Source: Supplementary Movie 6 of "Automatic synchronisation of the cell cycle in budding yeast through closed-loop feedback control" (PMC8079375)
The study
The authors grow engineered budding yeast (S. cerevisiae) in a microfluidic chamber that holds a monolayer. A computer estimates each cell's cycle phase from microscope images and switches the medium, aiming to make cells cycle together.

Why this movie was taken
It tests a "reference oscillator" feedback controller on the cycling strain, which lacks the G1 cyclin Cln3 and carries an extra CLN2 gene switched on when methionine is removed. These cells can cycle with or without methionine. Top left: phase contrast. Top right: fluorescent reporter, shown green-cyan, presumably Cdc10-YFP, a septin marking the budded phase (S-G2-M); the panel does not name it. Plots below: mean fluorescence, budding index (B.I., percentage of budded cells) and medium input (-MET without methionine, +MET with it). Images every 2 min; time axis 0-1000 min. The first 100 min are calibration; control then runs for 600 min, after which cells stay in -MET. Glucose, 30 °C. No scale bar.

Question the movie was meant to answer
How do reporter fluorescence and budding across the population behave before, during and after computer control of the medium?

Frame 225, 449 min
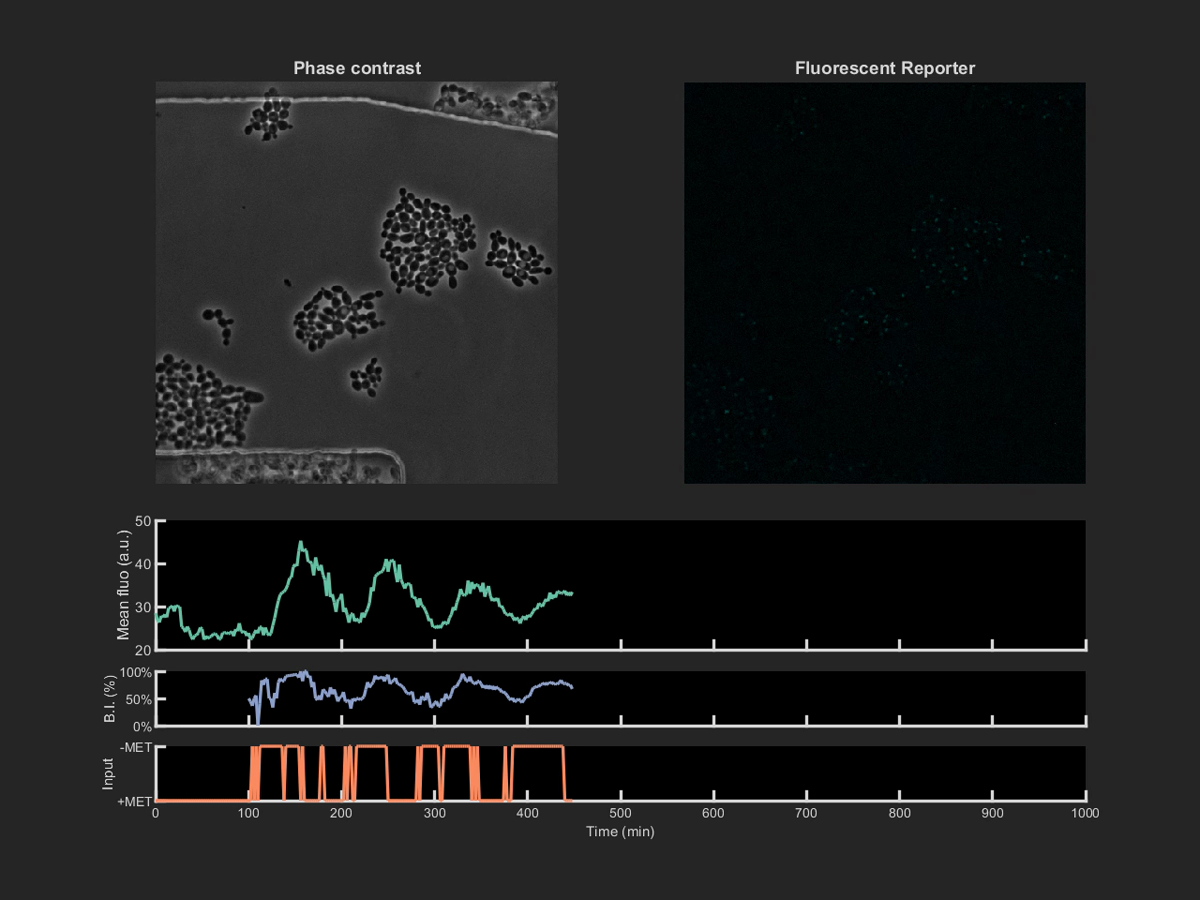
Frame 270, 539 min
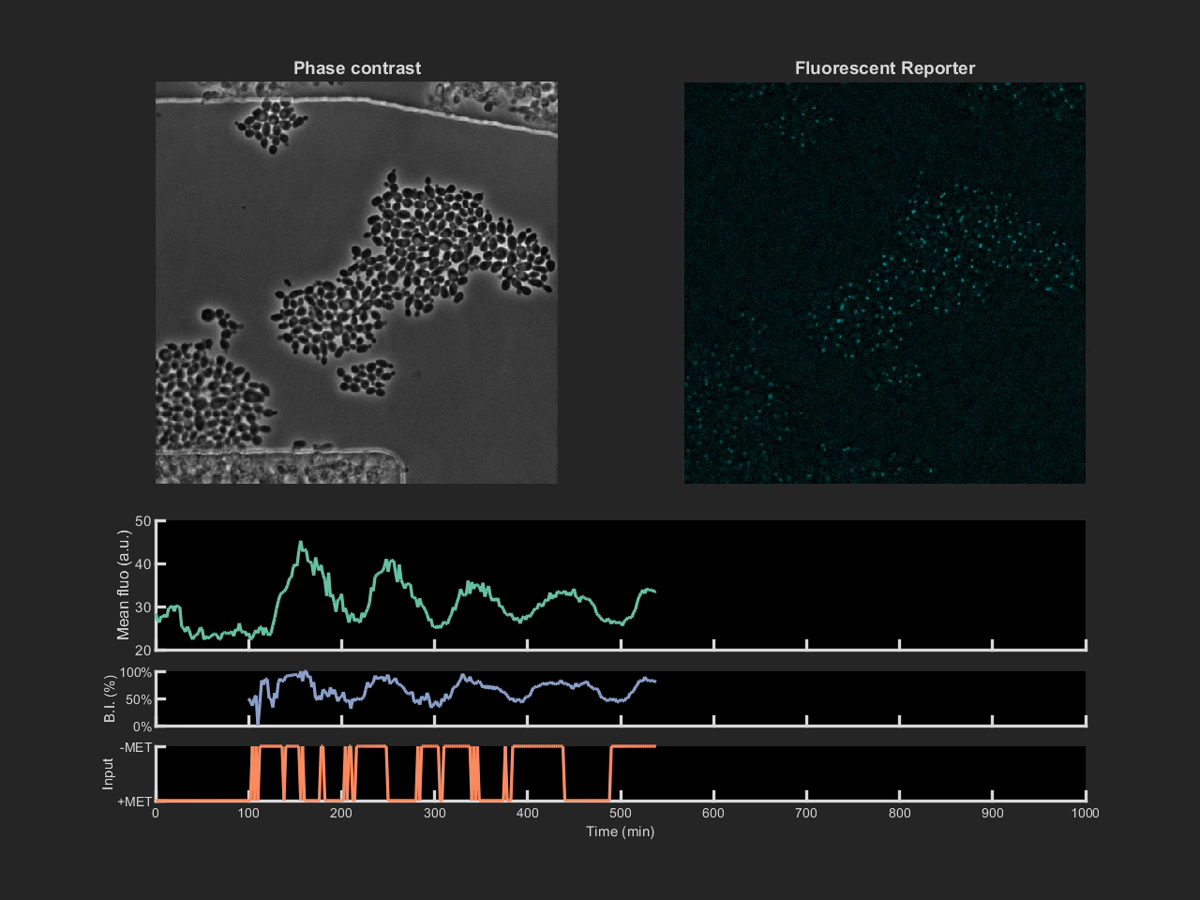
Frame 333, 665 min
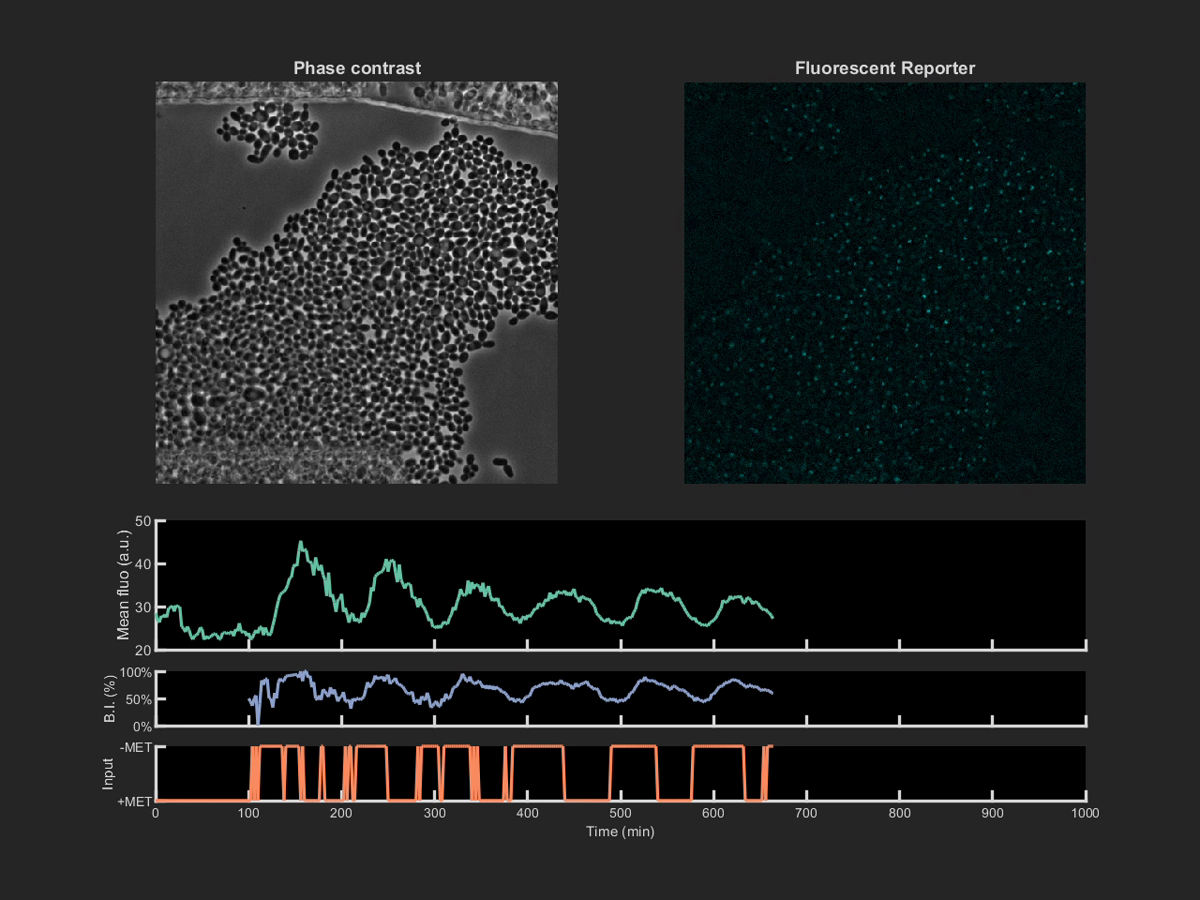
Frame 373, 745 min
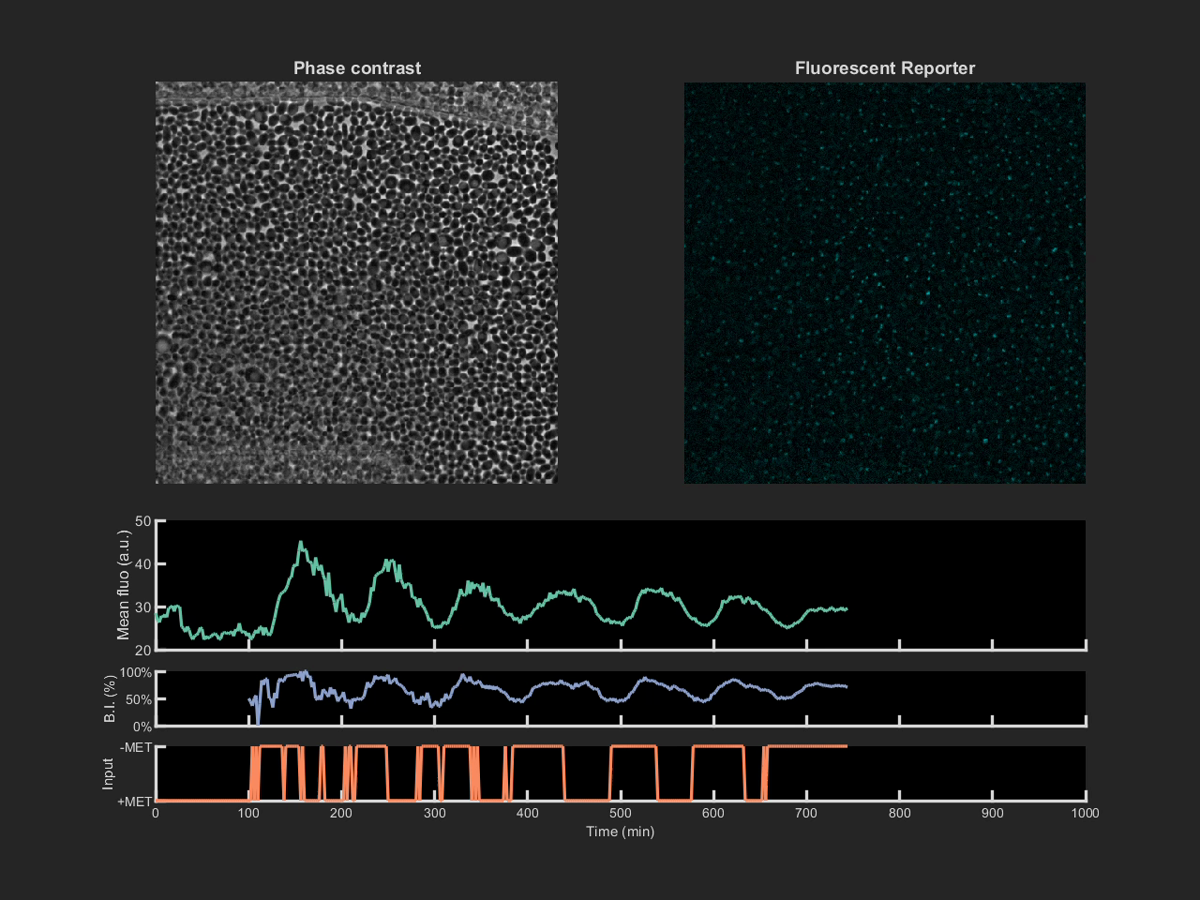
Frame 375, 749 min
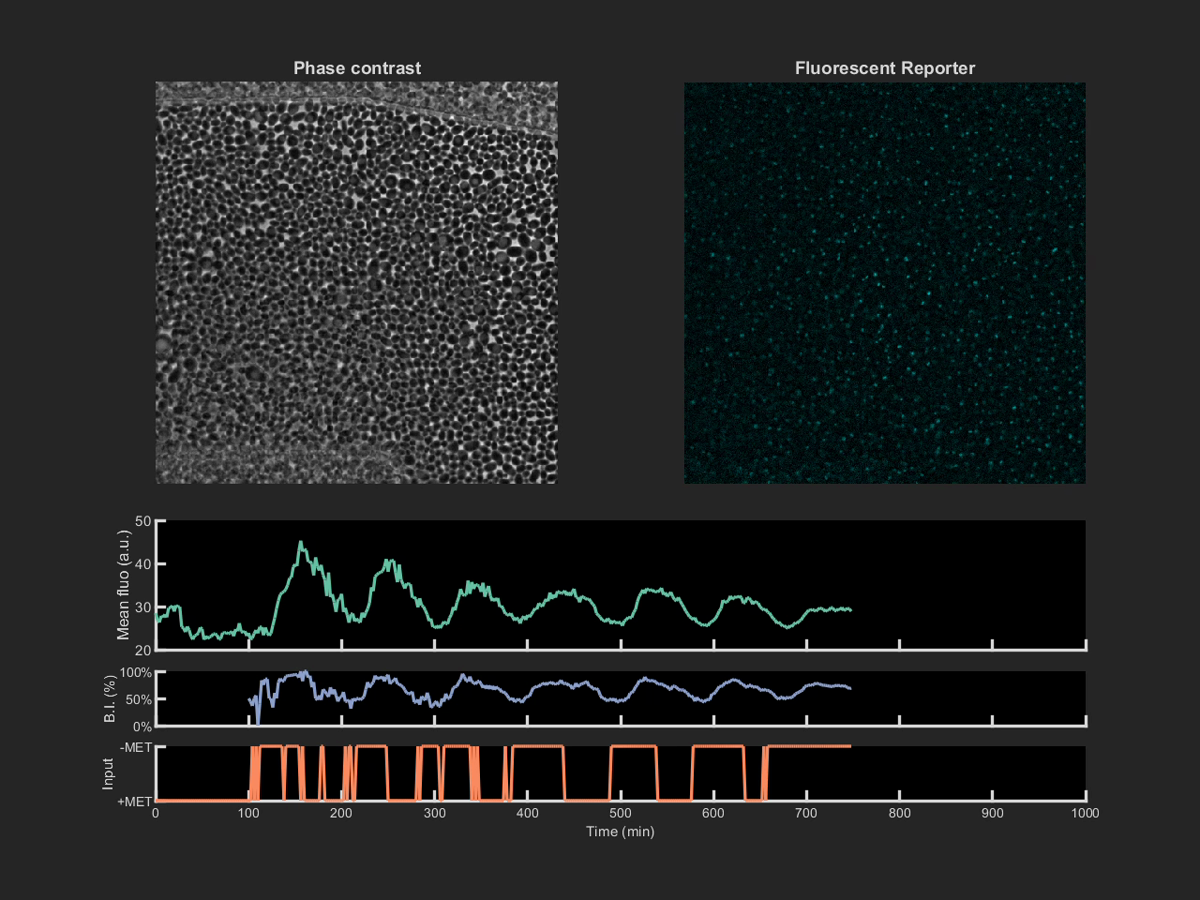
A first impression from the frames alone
Length of the methionine (repression) interval, more than length of the CLN2 pulse, may set how sharp the next budding wave is. Frames show: about 50 min of unbroken methionine (about 439-489 min) precedes the sharp fifth wave, and about 38 min (539-577) precedes a clear sixth. Only about 21 min (632-653) precedes the flattened seventh, although its CLN2-inducing medium is the longest of all. The fourth wave followed a shorter, interrupted methionine interval, had a long withdrawal of about 55 min, and was broad. Established: methionine represses MET promoters, and daughters are born small with a long G1. Inference: repression gathers late and early newborn cells in G1, and induction then releases them. Too long an induction admits each cell separately. The controller may thus have lost synchrony about 40 min before it was switched off. Few cycles and rising crowding limit this.

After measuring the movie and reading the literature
Repression time and budding-wave size: known, untested here
In one yeast recording, the last four budding waves were larger after longer time in the medium that keeps the division trigger off, but the link vanishes over all six measured waves, is mixed up with timing and crowding, fails in one replicate, and the underlying principle is already published.

The test this idea needs, changing repression time while holding pulse phase and crowding fixed, cannot be run on these movies. The substitutes are mostly null or contrary.

These yeast divide on their own; removing methionine switches on extra CLN2 and pushes unbudded cells to bud. The reader proposed that time with CLN2 off, more than pulse length, sets how sharp the next budding wave is.

What is seen: net methionine time before waves 4-7 was 34, 48, 38 and 22 min, and the budding index rose by 32, 37, 36 and 25 points. All four rank together (r = 0.96, p = 0.04). Over all six measured waves the correlation is 0.54-0.65 and not significant; without wave 7 it is about zero (correcting an error of mine). Width shows no relation, and rise time is 12-14 min in six of six waves. Waves 4 and 6 had similar schedules but widths of 70 and 50 min. Septin spots counted in the images follow the index and make wave 7 the weakest of the last four, though wave 2 is lower still.

What is untested: the cause. Before wave 7, methionine was withdrawn with about 65% of cells still budded, against 49-55% for waves 4-6. Fewer cells could respond. But with four waves this predictor is itself not significant (r = -0.83, p = 0.17) and covaries with methionine time. The field also became confluent as wave 7 peaked, and open-loop waves with a fixed 60 min of methionine flatten late too. Decline with wave order fits as well.

Other runs: in one replicate about 25 min of methionine was followed by a clear wave; the other is inconclusive. Movie 4 shows a weak, non-significant trend (r = 0.51, p = 0.38, n = 5). An unfitted timer model saturates by 20-30 min of repression and fails to reproduce the wave 7 drop.

Pulse length seems not to set the upstroke: one 18 min pulse in Movie 4 worked as well as four 60 min pulses. Over many cycles the paper does report an effect of pulse length.

Loss of synchrony at about 660 min is too early; budding still dipped to 52% at 676 min.

The paper plots the traces without this analysis. Optogenetic CLN2 work has varied arrest length directly, and a model of this genetic design found an optimum pulse length. I judge the principle known and this record unable to test it.

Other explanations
1. Crowding/phase-estimation decline (authors' explanation, peer review file). For: field confluent at about 715 min, as wave 7 peaks; in Supplementary Fig. 7k-o, with +MET fixed at 60 min, waves still flatten after about 750 min at over 1000 cells (1 experiment). Against: raw-pixel spots also show a weak wave 7, so not segmentation alone. 0.55 as a contributor.
2. Pulse phase/unbudded fraction at release: overlaps the preferred account; n = 4, not significant. 0.5.
3. Decline with wave number. For: slope r = -0.92, p = 0.009; height r = -0.80, p = 0.05 (n = 6; unaffected by the correction). Against: wave 5 recovers over wave 4. 0.4.
4. No methionine after wave 7, so early dividers rebud at once: fits the shallow fall (11 points, against 32-46 for waves 2-6), not the lower peak. 0.5 for the fall; 1 event.
5. Colonies out of phase in wave 4: spot peaks at 431 and 423 min do not support it. 0.1. The broad wave 4 remains unexplained.
6. CLN2-pulse length sets the upstroke. Against: upstroke is 12-14 min in 6 of 6 waves, and one 18 min pulse in Movie 4 gave 45.6 points against 39-53 for four 60 min pulses. But the paper reports that 20 min pulses synchronise more slowly than 30 min, and a model predicts lower synchrony beyond 40 min, so pulse length matters over many cycles. 0.15.
7. Display artefact: dim frames exist, but trace, spots and Fig. 4 agree. 0.03.

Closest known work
Nearest: PMC13721752 (opened). Light-controlled CLN2, repression of 80, 100, 130 min compared: 100 and 130 released about 80% of cells; 80 was too short for many to reach G1 arrest; longer dark raises the arrested fraction. Same principle, varied independently. Differs: cln1 cln3 deleted, near-complete arrest, light.
PMC4016136 (opened): model of cln3 MET3-CLN2 cells at fixed 78 min period; 40 min pulses raise synchrony 36%, longer ones lower it, because they overlap the unresponsive budded phase. Repression shortens correspondingly. Theory, not wave by wave.
PMC2194624 (opened): MET3-CLN2 device, about 17 min promoter delay; full synchrony at 130 min period, incomplete at 78 min because small daughters miss pulses.
Charvin's experimental paper on this strain (reference 31 of the source) did not appear in three searches and was not opened.
Left as new: only the wave-by-wave ranking of four late waves in a strain that never fully arrests, which is not established.

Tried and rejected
My own six-wave correlation in a check (coding error for wave 3), replaced by a check. Width as sharpness: no relation. Adaptive spot threshold drifts with coverage; fixed threshold used. Out-of-phase colonies for wave 4: not supported. Timer model: does not reproduce the wave 7 drop or the wave ranking. "Synchrony lost 40 min before switch-off": not supported as stated; B.I. still fell to 52% at 676 min, below the later desynchronised mean of 71.6% (s.d. 2.4), then rose to 77% at 710. The loss lies at about 680-720 min, overlapping confluence and the end of control at 700.

